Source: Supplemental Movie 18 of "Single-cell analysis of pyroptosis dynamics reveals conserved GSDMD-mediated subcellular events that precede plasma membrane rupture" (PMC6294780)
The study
The authors trigger pyroptosis, a lytic form of cell death, in primary mouse bone marrow-derived macrophages through different inflammasomes, and follow single cells by live spinning disk confocal microscopy. Gasdermin D (GSDMD) is a pore-forming protein cleaved by inflammatory caspases.

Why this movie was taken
It compares wild-type and GSDMD-/- macrophages. Cells were primed with Pam3csk4, loaded with the calcium indicator Fluo4 (green, brighter when calcium rises) and transfected with LPS (2 µg/ml, with Fugene) to activate the non-canonical, caspase-11 inflammasome. Propidium iodide (PI, red) in the medium stains nucleic acids once it can enter a cell. Left: transmitted light (DIC). Right: Fluo4 and PI, maximum intensity projection. There are two rows, one field each; the upper is probably wild-type and the lower GSDMD-/-, but the full caption was not available to confirm this. One frame every 2 min; the clock (h:min) runs from 00:00 to 01:36, zero being the start of imaging, about 2 h after LPS transfection. Scale bar 10 µm.

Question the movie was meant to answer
Do Fluo4 signal, PI staining and cell appearance change over time after LPS transfection, and does this differ between the two rows?

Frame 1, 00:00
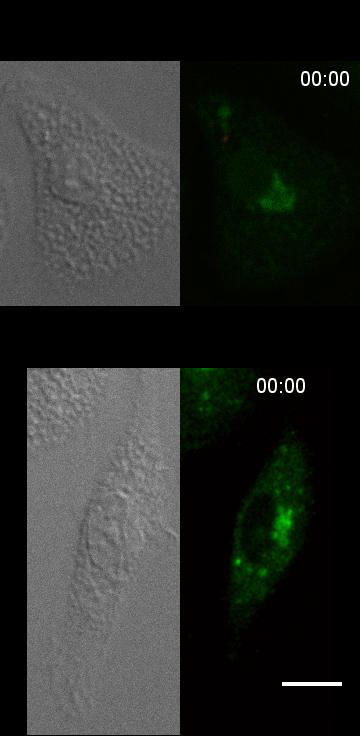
These are primary macrophages about two hours after LPS was delivered into their cytosol, and both still keep a sealed plasma membrane. In other work, cytosolic LPS binds caspase-11 directly and activates it; the caspase then cuts GSDMD, freeing an N-terminal fragment that forms pores in the plasma membrane. Resting macrophages hold cytosolic calcium near 100 nM against millimolar levels outside, so pores should let calcium run in and raise Fluo4. PI can reach the nucleus only once the membrane is leaky enough. Comparing the rows asks how much of this depends on GSDMD, if the lower cell is indeed the knockout.

For now neither nucleus stains with PI, and both cells remain spread and attached, the upper one broad with a granular cytoplasm, the lower one spindle-shaped. Fluo4 is dim in the upper cytosol, consistent with low calcium. The brighter patch beside each nucleus, and the puncta in the lower cell, probably reflect dye trapped in Golgi or endolysosomes rather than a cytosolic calcium rise. The lower cell's stronger signal could simply be heavier dye loading, so each cell is best compared with itself. The PI speck near the upper cell's narrow end is not nuclear, perhaps nucleic acid debris.

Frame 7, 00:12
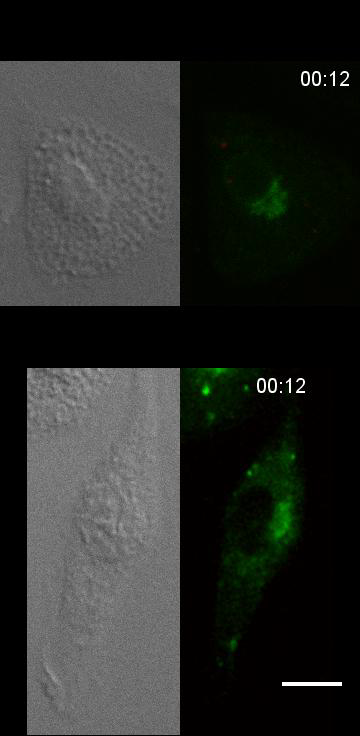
Neither macrophage has yet lost its membrane barrier: both nuclei still exclude PI, and Fluo4 shows no sustained rise in either cytosol. If caspase-11 is already cutting GSDMD in the upper cell, the pores are too few, or too well countered by calcium pumps and membrane repair, to register here.

The upper cell does change shape. It draws in its narrow end over about the first four minutes, carrying a Fluo4-bright body inward, and then stays rounder; that body is no longer visible by 00:08. Actomyosin contraction with release of adhesions probably drives this, which fits ordinary macrophage movement as well as an early response to LPS. Its nucleus and granules remain distinct, without ballooning.

The lower cell stays elongated and active, with a small ruffle or fold at its far tip. Its Fluo4 puncta change position between frames while the nucleus stays dark, supporting the earlier reading of dye in moving vesicles.

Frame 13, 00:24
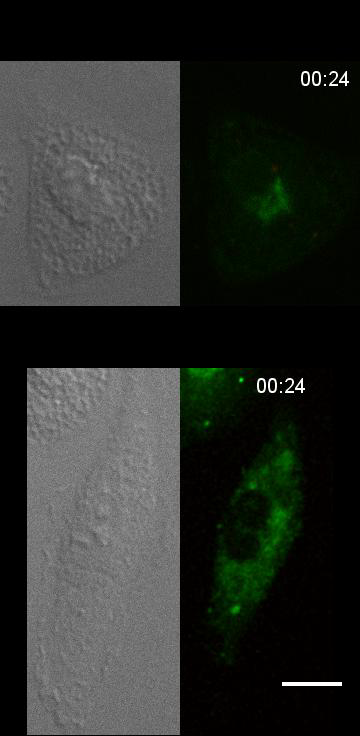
About 2 h 24 min after LPS transfection, neither macrophage shows the entry of calcium or PI expected from a membrane full of GSDMD pores. Both nuclei still exclude PI, and the upper cell's cytosolic Fluo4 stays low. Its juxtanuclear dye patch shifts from compact to branched and back, as a mobile Golgi or endolysosomal cluster might. Its corners extend slightly from about 00:22, so it is still remodelling its edge rather than swelling. A few PI specks change place within the cell outline, perhaps nucleic acid carried in endosomes.

The lower cell spreads: side ruffles appear around 00:14–00:16, and its far tip broadens into a thin lamella, probably through actin assembly. Its Fluo4 spreads along the cell and becomes more even, and the total signal from the cell also rises by about half, while the nucleus stays much darker. Moving vesicles alone would not add signal, so the dye is also getting brighter or coming into view. Calcium and free dye normally cross nuclear pores, so a dark nucleus argues for extra signal inside cytoplasmic organelles, or for flattening, rather than a large cytosolic calcium rise.

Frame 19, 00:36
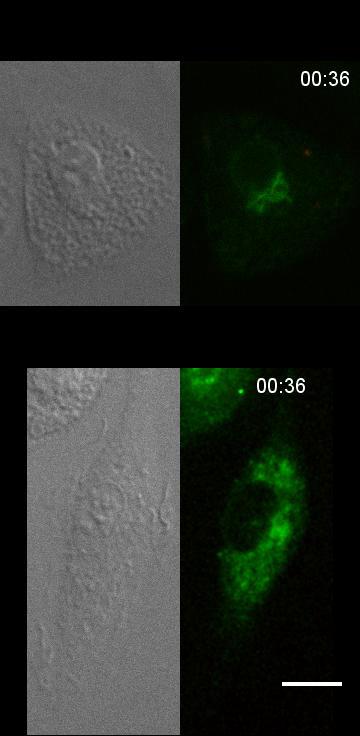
Both macrophages still hold their membrane barrier about 2 h 36 min after LPS transfection. Neither nucleus takes up PI, and neither cell balloons or shows the cytosol-wide and nuclear Fluo4 rise expected from pore-driven calcium entry. Any GSDMD activation in the upper cell therefore remains below what these dyes can report.

The lower cell reorganises most. Its Fluo4-bright compartments withdraw from both tapering ends and pack around the nucleus, while the nucleus stays dark. Crowding of dye-filled organelles, perhaps carried inward along microtubules, accounts for much of the local brightening. The cell's total Fluo4 also climbs by roughly a fifth, so the organelles themselves probably become brighter, through dye or calcium accumulating inside them. The broad lamella at its far tip narrows from about 00:28, and by 00:36 a folded ruffle stands beside the nucleus, so actin-driven protrusion is probably being redirected.

In the upper cell, the juxtanuclear patch resolves into branching strands, as a Golgi ribbon might, and a faint Fluo4 rim outlines the nucleus, perhaps dye in the nuclear envelope or nearby ER.

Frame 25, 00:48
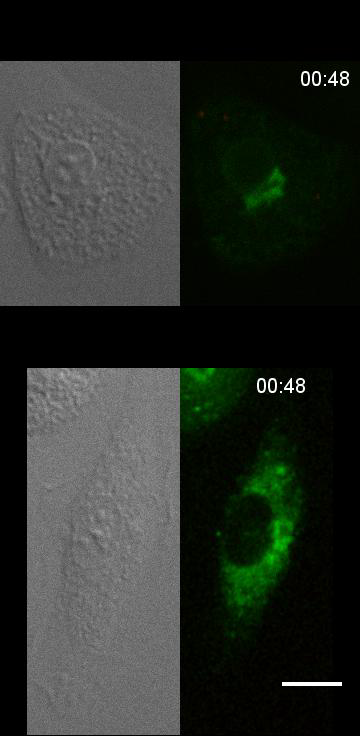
Both macrophages remain sealed about 2 h 48 min after LPS transfection: each nucleus still excludes PI, and Fluo4 shows no sustained rise across cytosol and nucleus. This is still no test of GSDMD, because the presumed wild-type cell has not visibly begun lysis either.

The upper cell edges outward on the side nearest its nucleus, without rounding or ballooning, as in slow, actin-driven spreading. Its branched juxtanuclear compartment gathers into a compact bar, and the faint rim of dye around the nucleus persists. A Golgi ribbon could remodel this way in a living cell, so the change need not signal injury.

In the lower cell, the ruffle beside the nucleus is gone by 00:38, while folds appear at the far tip around 00:38–00:40 and again near 00:44. My earlier idea of redirected protrusion is therefore weakened; brief, alternating ruffling fits better. The dye-filled compartments stay packed around the nucleus, with no net return toward the tapering ends, and the cell's total Fluo4 levels off. A steady signal that leaves the nucleus dark favours dye held in clustered organelles over progressive calcium overload.

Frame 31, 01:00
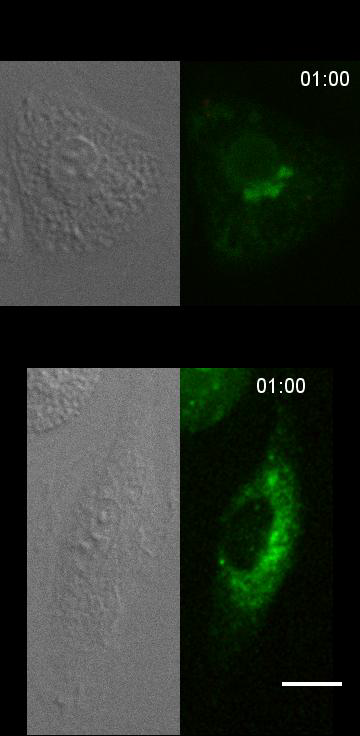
The upper macrophage may be showing its first slight calcium change: by about 00:56–01:00 a faint, diffuse Fluo4 signal fills the nucleus, where earlier only a rim stood out, at a little under twice its earlier level. Free dye and calcium both cross nuclear pores, so a small cytosolic rise would appear there. A few early GSDMD pores could cause it. The juxtanuclear compartment brightens over the same minutes, so it is not visibly emptying its dye into the cytosol. A slow gain in dye signal is harder to exclude: in a companion Fluo4 movie, a living, PI-negative macrophage brightens by about half over an hour. PI stays out of the nucleus, so any permeability is still minor. The cell's granules look coarser and its outline more angular, without rounding or ballooning.

The lower macrophage shows no comparable nuclear rise and remains motile. Folds appear at its far tip from 00:50 to 00:56, then along its flanks by 01:00, supporting alternating actin-driven ruffling. Its dye-filled compartments remain concentrated along one side of the nucleus, as in ongoing organelle traffic. Both cells still look alive, so the rows do not yet diverge decisively.

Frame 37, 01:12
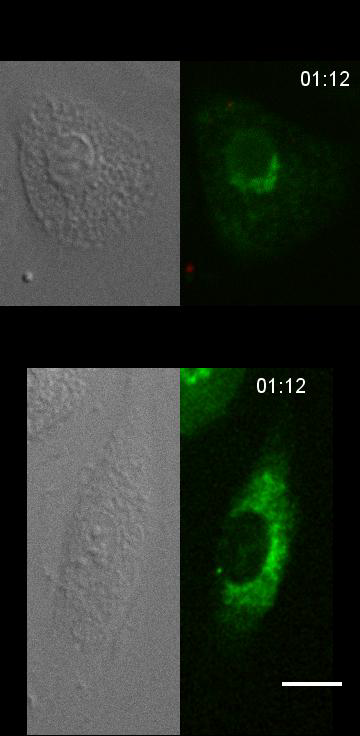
The upper macrophage still has a membrane that excludes PI, but the small Fluo4 change suspected earlier persists and grows. Diffuse signal in the nucleus is now roughly twice its level in the first 50 minutes, and by 01:10–01:12 is also slightly clearer through the cytoplasm. This fits modestly raised calcium, perhaps through a few GSDMD pores partly offset by pumps and repair. The juxtanuclear compartment bends from a bar to a crescent around the nucleus from about 01:06 and does not dim as it does so, which gives no support to dye emptying from it. A slow gain in dye signal still cannot be ruled out. The cell's margin sharpens from 01:06 and its outline becomes slightly more compact, probably through actomyosin contraction, without ballooning. The PI-positive speck arriving outside the cell is probably drifting debris, not evidence of its own lysis.

The lower macrophage keeps a dark, PI-negative nucleus. Its dye-filled compartments hold their place around the nucleus, and folds at the far tip come and go, one standing at 01:10 and fading by 01:12, as in a living, ruffling cell. The rows differ only subtly so far, with neither cell lysed.

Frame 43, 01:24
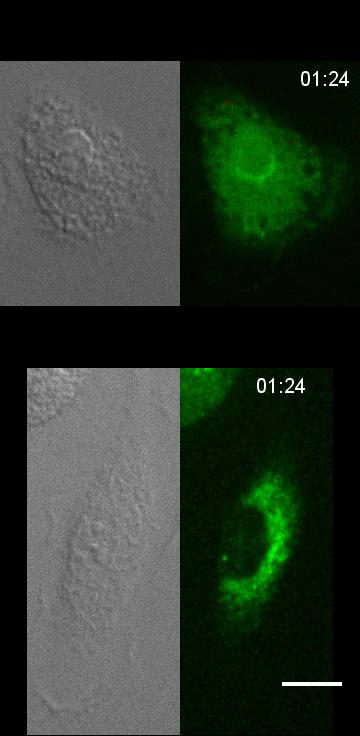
The upper macrophage now undergoes its first clear calcium surge, at the end of an accelerating climb. From 01:12 to 01:22 Fluo4 roughly doubles in both nucleus and cytosol, and it then rises by another 60–70 per cent within one two-minute interval throughout the cell. The juxtanuclear crescent brightens rather than empties during the climb and persists at the surge, so dye leaking from it cannot easily explain a rise this large. GSDMD pores probably admit calcium faster and faster until pumps and repair can no longer counter it, although release from ER stores could contribute. The nucleus remains PI-negative: calcium enters down a roughly 10,000-fold gradient, whereas PI must accumulate on nucleic acids to show. Retained Fluo4 also argues against complete rupture.

The cell's form changes too. The nucleus narrows to an oval by about 01:18, before the surge. The sharp, compact margin becomes ragged by 01:24, and dark, dye-excluding spaces appear near the periphery, probably vacuoles or gaps between retracting folds. Calcium-driven actomyosin contraction and cortical damage are plausible causes; ballooning is not visible.

The lower macrophage keeps a dark nucleus, and its dye-filled compartments draw slightly closer around it. The rows now diverge clearly, as expected if the lower cell lacks GSDMD, though one cell per row cannot establish this.

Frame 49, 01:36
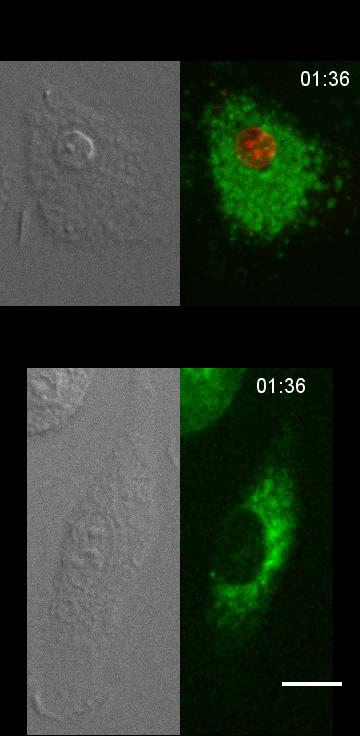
The upper macrophage now loses its membrane barrier and completes what looks like pyroptotic lysis. PI faintly tints the nucleus at 01:26, is clear by 01:28, two to four minutes after the calcium surge, and climbs through 01:36 as it binds nucleic acid, with bright foci that are probably chromocentres or nucleoli. Nuclear Fluo4 is already falling at 01:26 and mostly gone by 01:28, and the cytoplasm turns granular, so soluble dye is probably escaping while dye inside organelles remains and brightens. The late brightness therefore no longer reports cytosolic calcium simply. The juxtanuclear crescent breaks up by about 01:30, perhaps as Golgi or ER fragments. Cytoplasmic relief fades at 01:26 and is lost by 01:28, together with PI entry, as expected when cytosol drains; the flattened remnant stays attached. The nucleus stands out as a smaller, rounder disc, about 7 µm across against about 9 µm at 01:00, matching the nuclear rounding and condensation reported in pyroptosis (PMC12012027). GSDMD pores probably began the leak, but NINJ1-dependent rupture, known from later work, could have widened it; PI enters through GSDMD pores too and cannot tell them apart.

The lower macrophage keeps a dark, PI-negative nucleus and an active far-tip fold. This supports a GSDMD requirement, if the row assignment is right, but it could also simply have received less LPS.

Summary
Cytosolic LPS activates caspase-11, which in other work cuts GSDMD into a fragment that forms plasma-membrane pores (PMC12547243). Calcium enters down its steep gradient, while pumps and repair oppose it until leakage wins. The upper macrophage kept PI out for more than 80 minutes. It drew in its narrow end by 00:04, reshaped its margin and remodelled a Fluo4-bright juxtanuclear compartment, probably Golgi or endolysosomes. A faint nuclear Fluo4 rise from about 00:56–01:00 may mark early, compensated leakage; it accelerated after 01:12. Calcium then surged through cytosol and nucleus at 01:24 as the margin became ragged. PI tinted the nucleus at 01:26 and was clear by 01:28, when cytoplasmic relief and most nuclear Fluo4 were also lost. Granular signal remained, the nucleus rounded and shrank, and by 01:36 the cell was a flattened, attached remnant without obvious ballooning. The lower macrophage, probably GSDMD-/-, kept ruffling and moving dye-filled organelles around a PI-negative nucleus to the end.

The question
The movie answers partly. In the upper cell all three readouts change, in order: Fluo4 climbs from about 01:12 and surges at 01:24 as the margin becomes ragged, PI enters at 01:26–01:28, and cytoplasmic relief is lost over the same minutes. Comparing 01:12 with 01:36 shows the outcome. The lower cell stays PI-negative and motile. Its Fluo4 is not constant: total signal rises by half or more, mainly between 00:12 and 00:36, then levels off. Because its nucleus stays dark at 00:24, 00:48, 01:12 and 01:36, the added signal probably sits in organelles rather than reporting a cytosolic surge. Signal outside the cells also creeps up in both fields, perhaps from exported dye, so slow Fluo4 drifts mean little. The rows differ clearly. The movie cannot establish that GSDMD causes the difference: genotype is unconfirmed, one whole cell is shown per row, LPS delivery may vary, and the lower cell could die later.

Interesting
1. The upper nucleus gained faint Fluo4 about 25 minutes before the surge and reached about five times its early level by 01:22, still without PI. Sparse pores held in check by repair could explain this. The first part is no larger than the slow brightening of a PI-negative cell in a companion Fluo4 movie, but the climb after 01:12 exceeds it. Confidence is low before 01:12 and moderate after. Ratiometric calcium imaging, with or without external calcium or ESCRT-III inhibition, would test it.

2. The juxtanuclear compartment changed from bar to crescent around 01:06, before the surge, brightening rather than emptying, then broke up by about 01:30. Confidence in the change is high, but its identity and link to death are uncertain. Golgi and lysosome markers in wild-type, GSDMD-/- and caspase-11-deficient cells would distinguish early organelle damage from normal remodelling.

3. A partly visible neighbour in the lower field goes from punctate, dim Fluo4 to a brighter, more diffuse signal by about 00:36 and stays so to the end, without PI staining. If it is also GSDMD-/-, calcium might rise by another route, such as ER release or P2X7; dye leaving organelles, slow signal drift or rounding is equally plausible. Confidence is low. Imaging whole cells with a genetically encoded sensor and P2X7 blockade would test this.

